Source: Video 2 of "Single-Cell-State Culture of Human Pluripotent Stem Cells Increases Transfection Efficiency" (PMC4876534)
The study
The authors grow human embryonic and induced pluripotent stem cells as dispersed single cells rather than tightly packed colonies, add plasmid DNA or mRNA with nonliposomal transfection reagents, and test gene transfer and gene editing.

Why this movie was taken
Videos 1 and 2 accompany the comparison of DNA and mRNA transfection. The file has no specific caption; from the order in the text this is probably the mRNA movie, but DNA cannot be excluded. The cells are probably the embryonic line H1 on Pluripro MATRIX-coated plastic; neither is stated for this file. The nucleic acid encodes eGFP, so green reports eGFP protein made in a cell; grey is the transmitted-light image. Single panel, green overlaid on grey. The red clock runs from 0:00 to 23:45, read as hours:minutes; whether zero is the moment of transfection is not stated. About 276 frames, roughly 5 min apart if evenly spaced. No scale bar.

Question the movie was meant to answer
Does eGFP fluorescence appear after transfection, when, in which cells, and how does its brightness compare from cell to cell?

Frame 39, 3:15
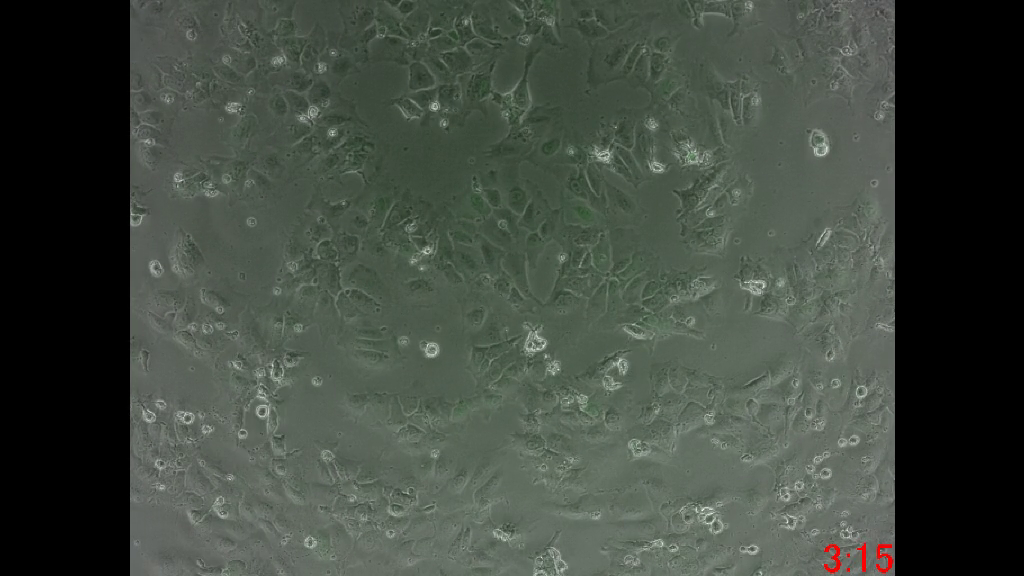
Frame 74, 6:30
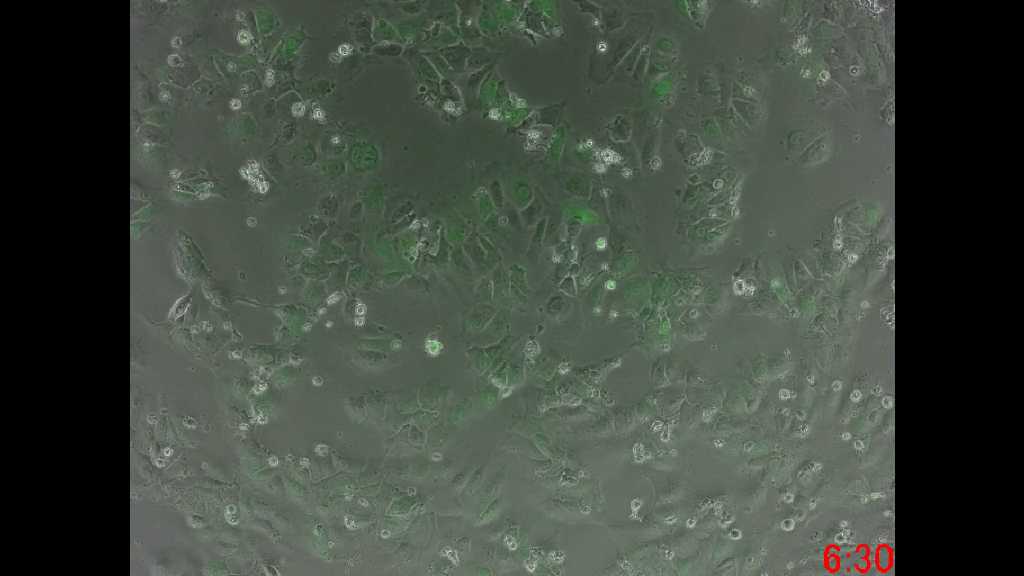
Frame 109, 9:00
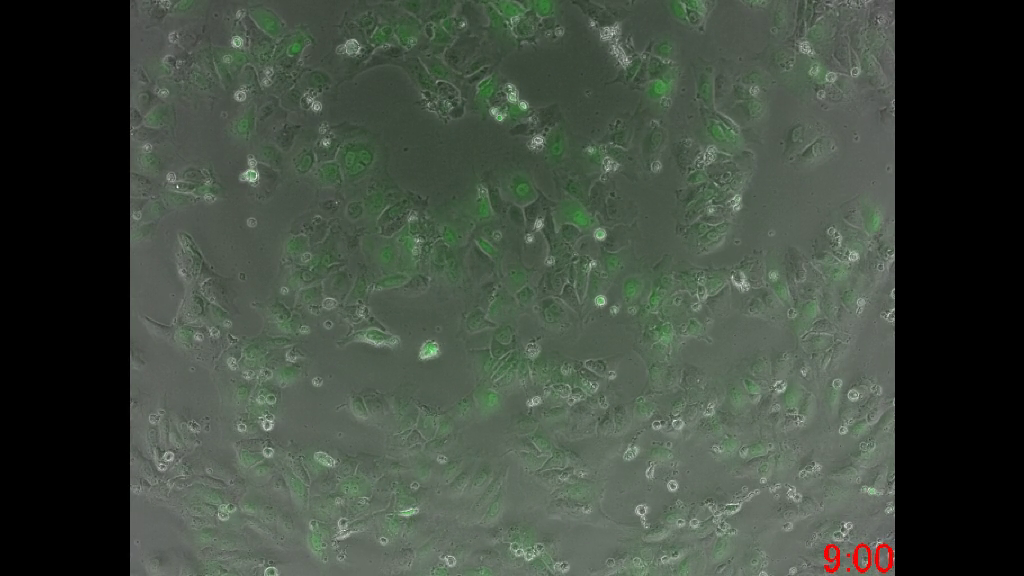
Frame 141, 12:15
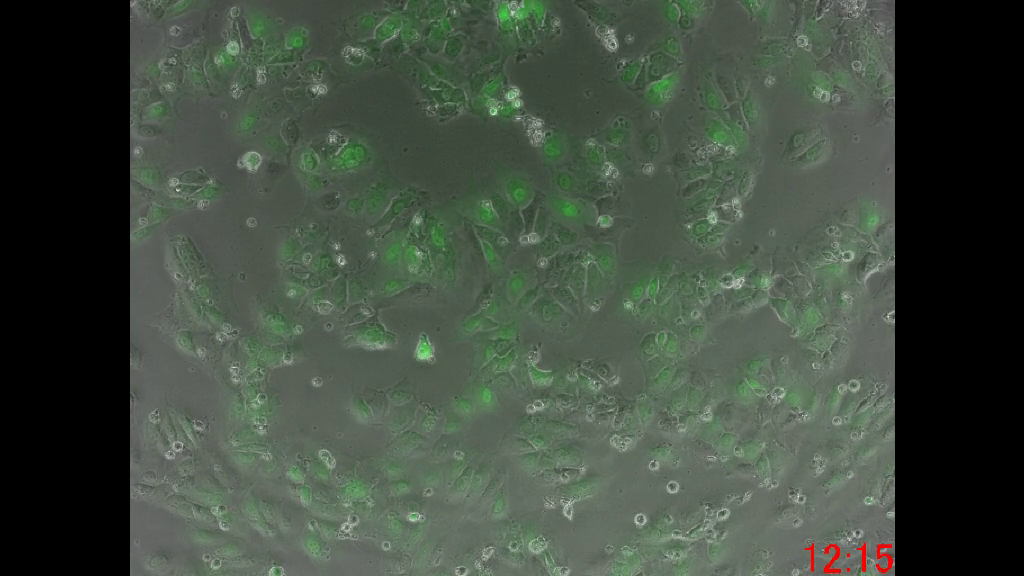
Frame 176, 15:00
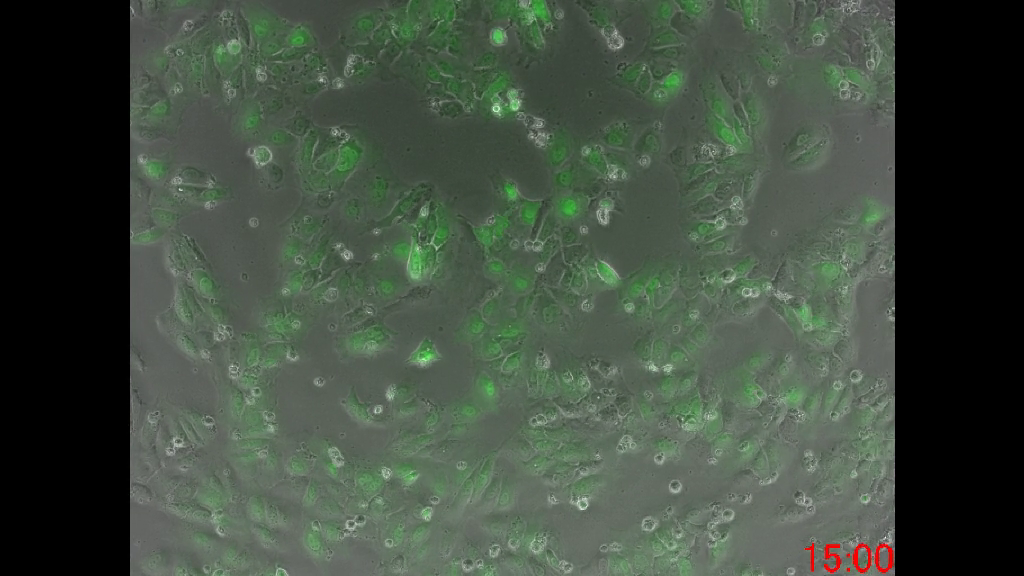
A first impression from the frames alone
A cell rounded for about nine hours gains eGFP, then respreads, possibly with two nuclei. Seen: this cell is compact and refractile by 2:45, stays compact while its eGFP rises, tapers at 11:30 to 12:15, then flattens and extends points. From about 17:30 it shows two brighter nucleus-like spots inside one outline. Long-rounded cells are easily scored as dying, yet this one kept protein and recovered. Inference: it may have arrested in mitosis and slipped or failed cytokinesis, giving a binucleate cell, or survived an early death-like contraction. Two closely attached daughters, or uneven thickness, are the plainer alternatives. Cells can translate mRNA while rounded, although mitotic translation is often reduced, so the steady gain also tests whether it was really in mitosis.

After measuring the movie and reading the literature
Stem cell rounds, likely divides, respreads hours later
One isolated human stem cell rounded up for about an hour, probably dividing, stayed contracted and blebby for about seven more hours while making green protein, and then flattened again as what is more likely two attached sister cells than one cell with two nuclei.

The decisive tests cannot be run here: there is no nuclear, membrane or caspase marker, and this is one cell. With that limit, the first reader was right that a contracted cell gained eGFP and spread again, but wrong that it was simply rounded for nine hours.

The movie contains 96 distinct images, 15 minutes apart. A flat cell occupies the spot until 2:15. At 2:30 it is a refractile round body 18 px away, back in place by 2:45 and there to the end. It is a clean ring for only about an hour. At 3:30 it lengthens, and by 4:00 it is wide and knobbly. It stays contracted and blebbed until about 11:00, tapers, and spreads between 13:00 and 17:00.

This resembles a division of ordinary length followed by very slow spreading. Two divisions examined closely in the same field show a ring followed by two bodies. The daughters of one flattened within an hour; a daughter of the other was still round more than five hours later. Long contraction therefore does not require mitotic arrest. No green was measurable in the ring stage. It appeared about 4:45 and reached half-maximum at 12:00, inside the field's interquartile range, so the cell does not test translation in mitosis.

At the end two green peaks are stable from 17:30. They lie 8 to 9 px apart for about three hours, then 12 to 15 px, with a deepening valley and a phase-bright line between them. The line's late height matches a known sister pair and typical neighbouring pairs, and is reached in only 8% of segments through single maxima. That favours two attached daughters, about 0.55. Against it, both control divisions show two separate round daughters and this cell never does; the line is weak before 21:00; and I had no verified binucleate cell for comparison. A binucleate survivor remains at about 0.27.

By eye, this was the only one of 84 rounding events in the movie to stay contracted that long and then spread, and none of 33 in Video 1 did so. An automated count misclassified this very cell, so I give no rate.

The paper does not mention it in text, any figure or supplement. The nearest work shows that isolated hESCs often die after dividing; others show reversible blebbing before attachment and rapid death after mitotic arrest. What is left is a single unlabelled example of a long contracted phase with recovery: interesting as a caution against scoring such a cell as dead, but not a new mechanism.

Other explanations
1. Ordinary-length mitosis with failed or reversed cytokinesis, giving one binucleate cell. For: no two separate daughters resolved after elongation; single outer outline; spots close for about three hours. Against: later separation, deep valley and line across the cell. Not excluded. About 0.27.
2. Mitotic arrest for many hours, then slippage. Against: ring state ends by 3:30, shape is irregular by 4:00; eGFP begins afterwards; in PMC6411485 a nocodazole-arrested H9 cell entered prometaphase at 15 min and died at 280 min. About 0.03.
3. No mitosis: contraction with dynamic blebbing, or recovery from an early death-like state, with uneven thickness or pre-existing nuclei. For: knobbly surface, debris, many neighbours contract and do not respread, no visible plate. Against: clean ring then elongation as in filmed divisions. Caspase state untestable. About 0.12.
4. Another cell replaced the first during the 2:15-2:30 gap. Against: the original cell vanishes as the body appears and the body returns to its position. About 0.02.
5. Focus, drift, display or saturation artefact: not supported by checks. About 0.01.
Translation during mitosis: not supported, no measurable eGFP in the ring stage.

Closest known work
Nearest: PMC4110749 (opened at passages). Time-lapse of hESCs; death after division is a bottleneck (both daughters die in 62% of first divisions), relieved by ROCK inhibition or cell contact; the authors suggest transient detachment at division triggers dissociation-type death. Same: isolated hESCs at risk just after dividing. Left as new: only one unlabelled example of about seven hours of contraction followed by recovery, which I did not see in the passages read.
PMC6414319 (opened at passages): reversible, non-apoptotic blebbing delays spreading of freshly plated hESCs, typically subsiding within an hour; cells that fail to attach die. Differs: at plating, not after division, and shorter.
PMC6411485 (opened at passages): hPSC mitosis about 29 min, over 30% abnormal; prometaphase arrest leads to rapid apoptosis; Aurora B inhibition causes failed cytokinesis. Same: error-prone hPSC mitosis. Differs: drug-induced failure, no spontaneous late respreading in those passages.
PMC5655817 (abstract only): anastasis, recovery after caspase activation; no caspase readout here.
PMC4169511 (abstract only): mRNA lipoplex expression kinetics, context for the eGFP rise.

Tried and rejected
Continuous mitotic arrest: rejected, ring state ends by 3:30. Unusual expression timing: rejected, half-maximum inside the field interquartile range. Drift, saturation, held frames: checked. Two-spot measure before 17:30 finds no stable pair, so two nuclei are not shown in the compact phase. Automated duration census: 81 unique tracks from 100 events, 14 ended within 2 h, 7 at 2-5 h, 13 at 5 h or more, 47 still bright at the end; it misclassified the target, so it is not used for a rate. Ridge control: separates field pairs from single maxima on average but 8% of single segments also reach 12, and no verified binucleate reference exists. Video 1: first script failed on frame count, rerun found no long case. Literature: seven searches; a limited search, with opened papers read at passages only.

